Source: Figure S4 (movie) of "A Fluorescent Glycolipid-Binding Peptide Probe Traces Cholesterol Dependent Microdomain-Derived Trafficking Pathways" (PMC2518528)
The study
The authors made a 25-amino-acid peptide from the amyloid peptide Aβ, designed as a sphingolipid-binding probe, coupled it to a dye, and tested its membrane binding and its route through live mammalian and Drosophila cells.

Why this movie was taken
To look at the probe in live human SH-SY5Y neuroblastoma cells alongside a marker of acidic compartments. Green is SBD coupled to Oregon Green (2 µM, 15 min, 37°C); red is Lysotracker Red (75 nM, 2 h), which labels acidic compartments; yellow is where both colours overlap in the image. No genetic or drug treatment is mentioned. Single panel, two-colour merge, widefield fluorescence (60x oil lens), 30 min after SBD labelling. The caption gives 5.7 min of real time at 1.2 s per frame, but the file has 120 frames, so the interval per frame is unsure. No clock or scale bar is visible in the first and last frames.

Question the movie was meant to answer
Where is the probe relative to the Lysotracker-labelled compartments, and how do the labelled objects behave over time?

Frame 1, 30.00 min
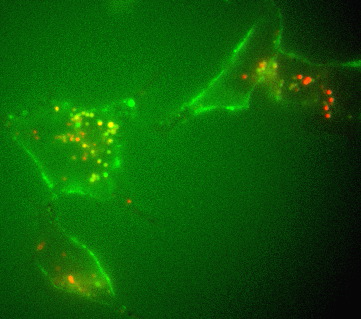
These human neuroblastoma cells continually take plasma membrane inward and sort it through endosomes, which recycle it or acidify as they mature toward lysosomes. SBD was designed to bind sphingolipids in the outer membrane leaflet, so its route may report where that membrane goes. Lysotracker, a weak base, is trapped by protonation in acidic late endosomes and lysosomes without identifying either. Following both will show whether SBD reaches acidic compartments and how those organelles move.

Thirty minutes after labelling, the probe is split between surface and interior. SBD still outlines stretches of cell edge, while the most heavily loaded cell holds dozens of puncta, many carrying both markers, so part of the probe has probably already been endocytosed into acidic organelles. The mix varies: some puncta are SBD-rich, perhaps less acidic endosomes, and others Lysotracker-rich. In a neighbouring cell, a row of round organelles carries Lysotracker with little SBD, possibly older lysosomes the probe has not reached. However, SBD signal fades toward that side of the field, and Oregon Green dims at lysosomal pH, so probe there could be missed. Widefield overlap also cannot exclude organelles stacked in depth; shared movement would be stronger evidence.

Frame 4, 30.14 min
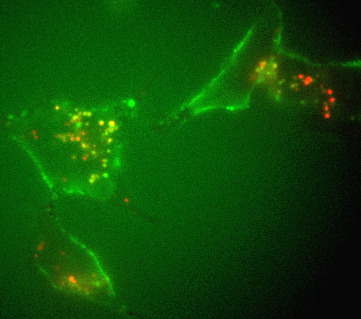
Most acidic organelles are holding station while a few travel, the stop-and-go pattern expected of endosomes and lysosomes alternating between tethering and motor-driven runs on microtubules. In the upper cell, a Lysotracker-rich organelle moves from the periphery into the central cluster, dimming and blurring as it arrives, probably because it leaves focus. Another creeps along a thin process toward the most loaded cell. Both inward movements would fit dynein transport, though no motor is labelled.

In the loaded cell, a punctum carrying both markers shifts toward an SBD-rich neighbour, and its two signals become offset. If the channels were captured in sequence, one moving organelle would look split this way, so this is not clear evidence of sorting or fission. Near the edge of the lower cell, a small Lysotracker punctum appears beside a larger one, either separating from it or entering focus. SBD still outlines the cell edges, with no visible new uptake over these few seconds.

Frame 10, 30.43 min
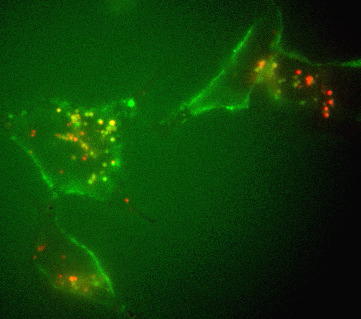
The cells are moving individual acidic organelles in both directions while most only jiggle in place, as expected of lysosomes that can bind both kinesin and dynein [PMC9452499]. In the loaded cell, the punctum already carrying both markers runs outward in the first few seconds and stops beside an SBD-rich patch at the cell edge; an outward run fits kinesin on microtubules. SBD leads Lysotracker while it moves and the two realign once it stops, which fits one organelle captured in sequence. It brought SBD with it, so the patch is not needed to explain its mixed signal, and the frames don't show docking, fusion or probe transfer.

In the lower cell, a dim Lysotracker punctum moves toward the bright central cluster and sharpens, probably by entering focus. The organelle in the thin process has stalled, with only a brief back-and-forth, as if tethered or pulled by opposing motors. In the upper cell, one Lysotracker-rich organelle draws away from a larger clump, mostly late in the interval, while the row nearby stays together and remains poor in SBD.

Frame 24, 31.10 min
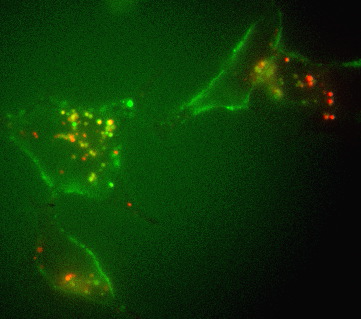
Acidic organelles in the upper cell are being repositioned one by one. The Lysotracker-rich organelle that had left the clump travels on toward the SBD-outlined cell edge, first slowly, then in a quicker step before stopping. The row that had stayed together now rearranges: its last two members come so close that they cannot be resolved, then separate side by side and stay that way. That looks like passing or brief contact rather than stable fusion, though content exchange can't be excluded. Neither event brings lasting, obvious SBD into them.

In the lower cell, a dim Lysotracker organelle moves steadily inward and joins the central cluster by about 30.9 min, a directed run that fits dynein.

In the loaded cell, the organelle parked beside the edge patch slides along the margin, mostly late. A bright SBD punctum with only weak Lysotracker shifts outward, also late. Its movement makes it a separate carrier, perhaps a recycling or early endosome that is only mildly acidic. The organelle in the thin process slips slightly away from the cell body, then stalls, consistent with opposing motors or slack tethering.

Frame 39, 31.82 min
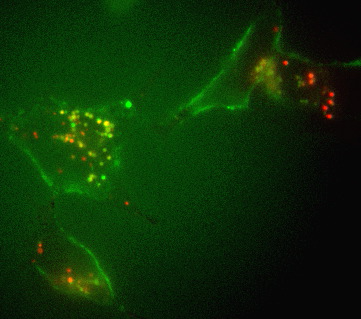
The cells keep reversing the movements of their organelles, so the earlier runs were not commitments to one destination. In the upper cell, the last two members of the Lysotracker-rich row stay side by side until, around midway, one steps toward the row, leaving four distinct organelles in a curved chain. That weakens the case for stable fusion further, though brief content exchange remains possible.

In the loaded cell, the organelle at the edge patch slips back along the margin at once, holds, then steps inward late. Clear of the patch it still carries both markers, which supports real SBD in a Lysotracker-positive organelle. Its Lysotracker signal drops by about half during this step while SBD does not; a change of depth, if the two signals focus differently, or a brief loss of acidity could explain that. The SBD-rich carrier also turns back inward, mostly late, and remains poor in Lysotracker.

In the lower cell, the bright Lysotracker cluster resolves into two puncta that draw apart; since a separate organelle had joined it earlier, parting neighbours are likelier than fission. The organelle in the thin process slips outward, runs inward, then slips back, consistent with opposing motors.

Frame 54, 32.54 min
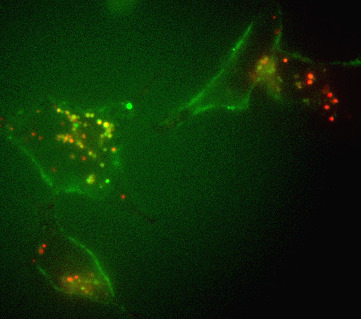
The cells keep organelles in contact only briefly before motors or drag part them again. In the upper cell, the second member of the Lysotracker-rich chain steps outward by midway and the last drifts away, so the chain loosens but stays distinct and SBD-poor. A faint Lysotracker punctum appears beyond it, then nearly vanishes, probably crossing the focal plane. In the lower cell, the two central puncta come back together, then end side by side. Their renewed approach favours neighbouring organelles over a completed fission.

In the loaded cell, a Lysotracker doublet separates by midway. The organelle with both markers near the edge patch regains the Lysotracker signal it had lost by about midway, with SBD steady, so the dip was temporary; it then runs along the margin late and ends with weaker SBD, from quenching, probe loss or a change of depth. The SBD-rich carrier turns outward again, then slips back slightly, still poor in Lysotracker. The organelle in the thin process makes a clear inward run midway, then stalls, consistent with dynein winning for a while.

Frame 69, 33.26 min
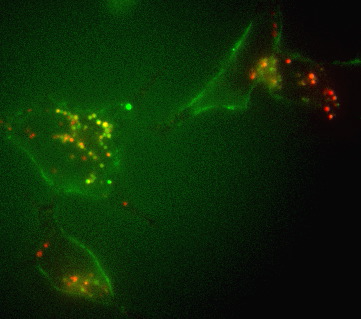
The cells keep reshuffling their acidic organelles, with little change in which ones carry SBD. In the upper cell, a Lysotracker-rich organelle appears at the flank of the central cluster about a third of the way through, drifts away from it, then comes back along it and brightens late. Haze was already there, so it probably rose into focus rather than newly acidified. The outer chain tightens: its last two members draw together, and a faint neighbour comes up against the first, mostly late.

In the loaded cell, the organelle near the edge patch steps inward midway, still Lysotracker-rich, while the SBD-rich carrier slips inward, then outward, still poor in Lysotracker. Two Lysotracker puncta on the opposite side converge. The organelle in the thin process undoes its inward run in two outward steps, so dynein's apparent win was temporary.

In the lower cell, the two central puncta become unresolvable and end as one bright spot with a separate punctum farther along. Close apposition, fusion or defocus could each explain this. The peripheral pair moves apart, and a small punctum at the margin closes on the larger member until the two cannot be told apart.

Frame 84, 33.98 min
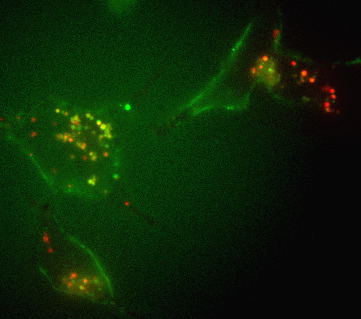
Acidic organelles in these cells pair and part within seconds, so proximity is a poor sign of fusion. In the upper cell, the Lysotracker-rich doublet, which also carries some SBD, separates mainly in the last few seconds, as its larger member moves inward. The chain does the reverse: its last member closes on the next by midway and ends almost touching it. The Lysotracker-rich organelle near the SBD-outlined edge steps up to that edge by midway, shows more SBD there, then moves off inward and loses most of it, so edge signal or a change of depth explains the gain better than lasting uptake.

In the lower cell, the peripheral pair draws together, seems to pass, then parts again, consistent with separate organelles on neighbouring tracks.

In the loaded cell, the SBD-rich carrier lingers, then runs to the cell edge late, probably kinesin-driven. A weak Lysotracker signal trails it and realigns when it rests; sequential capture of one moving organelle explains this, so the carrier itself is probably mildly acidic, and neither further acidification nor exocytosis is shown. A faint Lysotracker punctum also appears by the lower margin and travels along it, mostly late.

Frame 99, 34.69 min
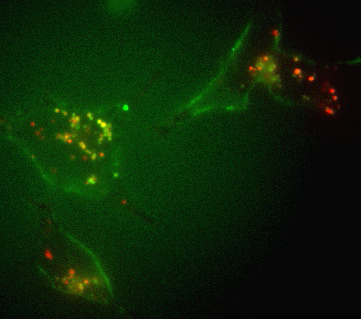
Acidic organelles in these cells are meeting, pausing and sometimes parting, in keeping with separate carriers on crossing tracks. In the upper cell, the Lysotracker-rich organelle that had left the SBD-outlined edge moves in beside the doublet's larger member within seconds, then returns to the edge; the doublet's smaller member hardly moves. At the edge it again gains SBD signal, having lost an earlier gain when it moved away, so the edge or a change of depth is the likelier source. In the outer chain, the last two members become unresolvable early and stay so; this could be fusion or tight apposition.

In the lower cell, the peripheral pair first draws apart. Its larger member then runs inward from midway and meets the smaller one as a single bright spot, probably dynein-driven, again without proving fusion.

In the loaded cell, the SBD-rich carrier darts along the margin toward the edge patch and back. Its weak Lysotracker signal trails on opposite sides on the two legs and coincides at rest, so both markers probably ride in one carrier. Its persistence argues against exocytosis so far. Puncta carrying both markers line up between two clusters, perhaps along a shared track.

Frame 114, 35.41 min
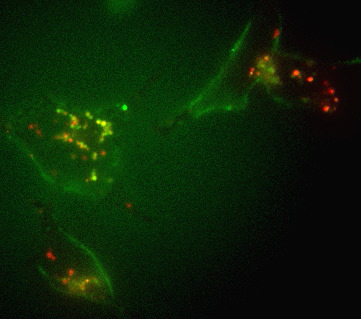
Acidic organelles in these cells separate again after apparent mergers, so tight apposition explains those mergers better than stable fusion. In the upper cell, the last two Lysotracker-rich members of the outer chain, unresolvable before, are distinct by about 34.9 min, then close up again late. The organelle at the SBD-outlined edge slides along it and fades by about 34.8 min, probably out of focus. In the lower cell, the single peripheral spot stretches and resolves into two lobes, though fusion followed by fission can't be excluded. At the central cluster's flank, two puncta rearrange early, and one shows both markers.

In the loaded cell, the SBD-rich carrier holds at the edge, then slips inward and loses more than half its SBD signal within seconds, at about 35.2 min. Its weak Lysotracker signal barely changes, so simple loss of focus fits poorly. Oregon Green quenching, loss of SBD, or a depth shift if the two signals focus differently remain possible; no spread onto the membrane is visible and Lysotracker does not rise, so neither exocytosis nor acidification is established. The row carrying both markers opens a gap, weakening the shared-track idea. In the thin process, the acidic organelle steps outward early, then stalls.

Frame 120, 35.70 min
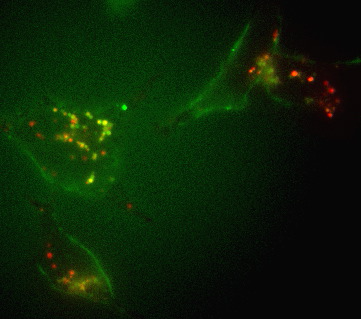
Acidic organelles in these cells again come apart after close contact, which strengthens the case for apposition over stable fusion. In the lower cell, the two-lobed peripheral spot separates within seconds: the smaller Lysotracker punctum steps toward the central cluster, then largely stalls, while its partner stays put. The inward step fits dynein. In the upper cell, the chain's last member shifts outward, mostly before 35.56 min, and the spot resolves into smaller puncta. One looks more mixed, so calling the whole chain SBD-poor may be too strong; a refocused neighbour could also explain it.

In the loaded cell, a bright group of puncta carrying both markers moves gradually against a small Lysotracker-rich neighbour and ends touching it, without proof of probe transfer. A Lysotracker punctum slides along the SBD-outlined margin, and two on the same side draw apart, as if on independent tracks. The dimmed carrier stays faint in SBD without gaining Lysotracker. The thin-process organelle remains stalled, probably tethered or held by balanced motors.

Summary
These neuroblastoma cells take surface membrane inward and sort it through endosomes, some of which acidify. SBD, designed to bind sphingolipids, was already at cell edges and in internal puncta at 30 min, so uptake largely preceded the movie; later work also found SBD variants in vesicles of these cells [PMC3520979]. The loaded cell kept many puncta carrying both markers to 35.7 min, beside SBD-rich and Lysotracker-rich ones. The upper cell's outer chain stayed SBD-poor, with weak SBD detectable in most members, while a larger Lysotracker-rich pair nearby carried clear SBD.

What changed was mostly position. Most organelles jiggled while a few ran and reversed, as expected if tethering alternates with motor transport. The organelle in the thin process ran inward by 32.5 min and was back outward by 35.7 min. Neighbours met and parted: the upper chain rearranged throughout, and the lower cell's peripheral spot, compact by 34.7 min, had separated by 35.7 min, favouring apposition over stable fusion. Edge and cell-free SBD signal roughly halved while many puncta held theirs, so uniform bleaching does not explain everything and the cause is open. No transfer of probe into an acidic organelle was clearly seen.

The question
The movie answers partly. SBD overlaps Lysotracker in many puncta of the loaded cell from 30.00 to 35.70 min, but it also marks cell edges and Lysotracker-poor puncta, while the upper cell's outer chain is SBD-poor. Shared movement is the best evidence of real co-residence: one punctum ran to the edge patch with both markers (30.1 to 30.3 min), and the SBD-rich carrier kept a weak Lysotracker signal through its runs (33.8 to 34.4 min). Lysotracker lagged during steps and realigned at rest, as expected if it was captured just before SBD. The first organelle later lost most of its SBD signal while staying Lysotracker-rich, so overlap in one frame misses some history. Widefield depth and Oregon Green's dimming at acidic pH (pKa about 4.7 [PMC2632630]) limit the rest. Behaviour is clearer: mostly local jiggling, occasional bidirectional runs, and brief contacts (31.10, 32.54, 34.69, 35.70 min). Speeds are unsure because the frame interval is. Arrival of SBD in these organelles is not shown.

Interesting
1. Cells differ in overlap. The upper cell's outer acidic organelles may be older lysosomes, receive less SBD, or hide it by quenching. The difference is fairly certain within this field, its cause is not, and dimmer SBD signal there contributes. One Lysotracker-rich organelle there gained SBD signal on visits to the cell edge and lost it when it left, so passing gains are poor evidence of uptake. Neutralising the compartments, a pH-insensitive dye and a longer chase would separate these.

2. An SBD-rich carrier in the loaded cell, with weak Lysotracker of its own, reversed repeatedly, reached the edge by 34.0 min, then lost more than half its SBD signal at about 35.2 min while its Lysotracker barely changed. It could be a recycling or early endosome. I am fairly sure it was one object, and unsure of its identity and of whether quenching, probe loss or a change of depth dimmed it. Rab11, Rab5 and transferrin labelling, a pH-insensitive dye, and TIRF imaging for exocytosis would test this.

3. A bright SBD body beyond the loaded cell's upper margin, without Lysotracker, crept toward the cell, staying bright as nearby edge signal faded. It might be the tip of a retracting process, a membrane bleb or attached peptide aggregate. The drift is fairly certain, its cause a guess. A membrane marker, actin imaging and confocal stacks could distinguish them.

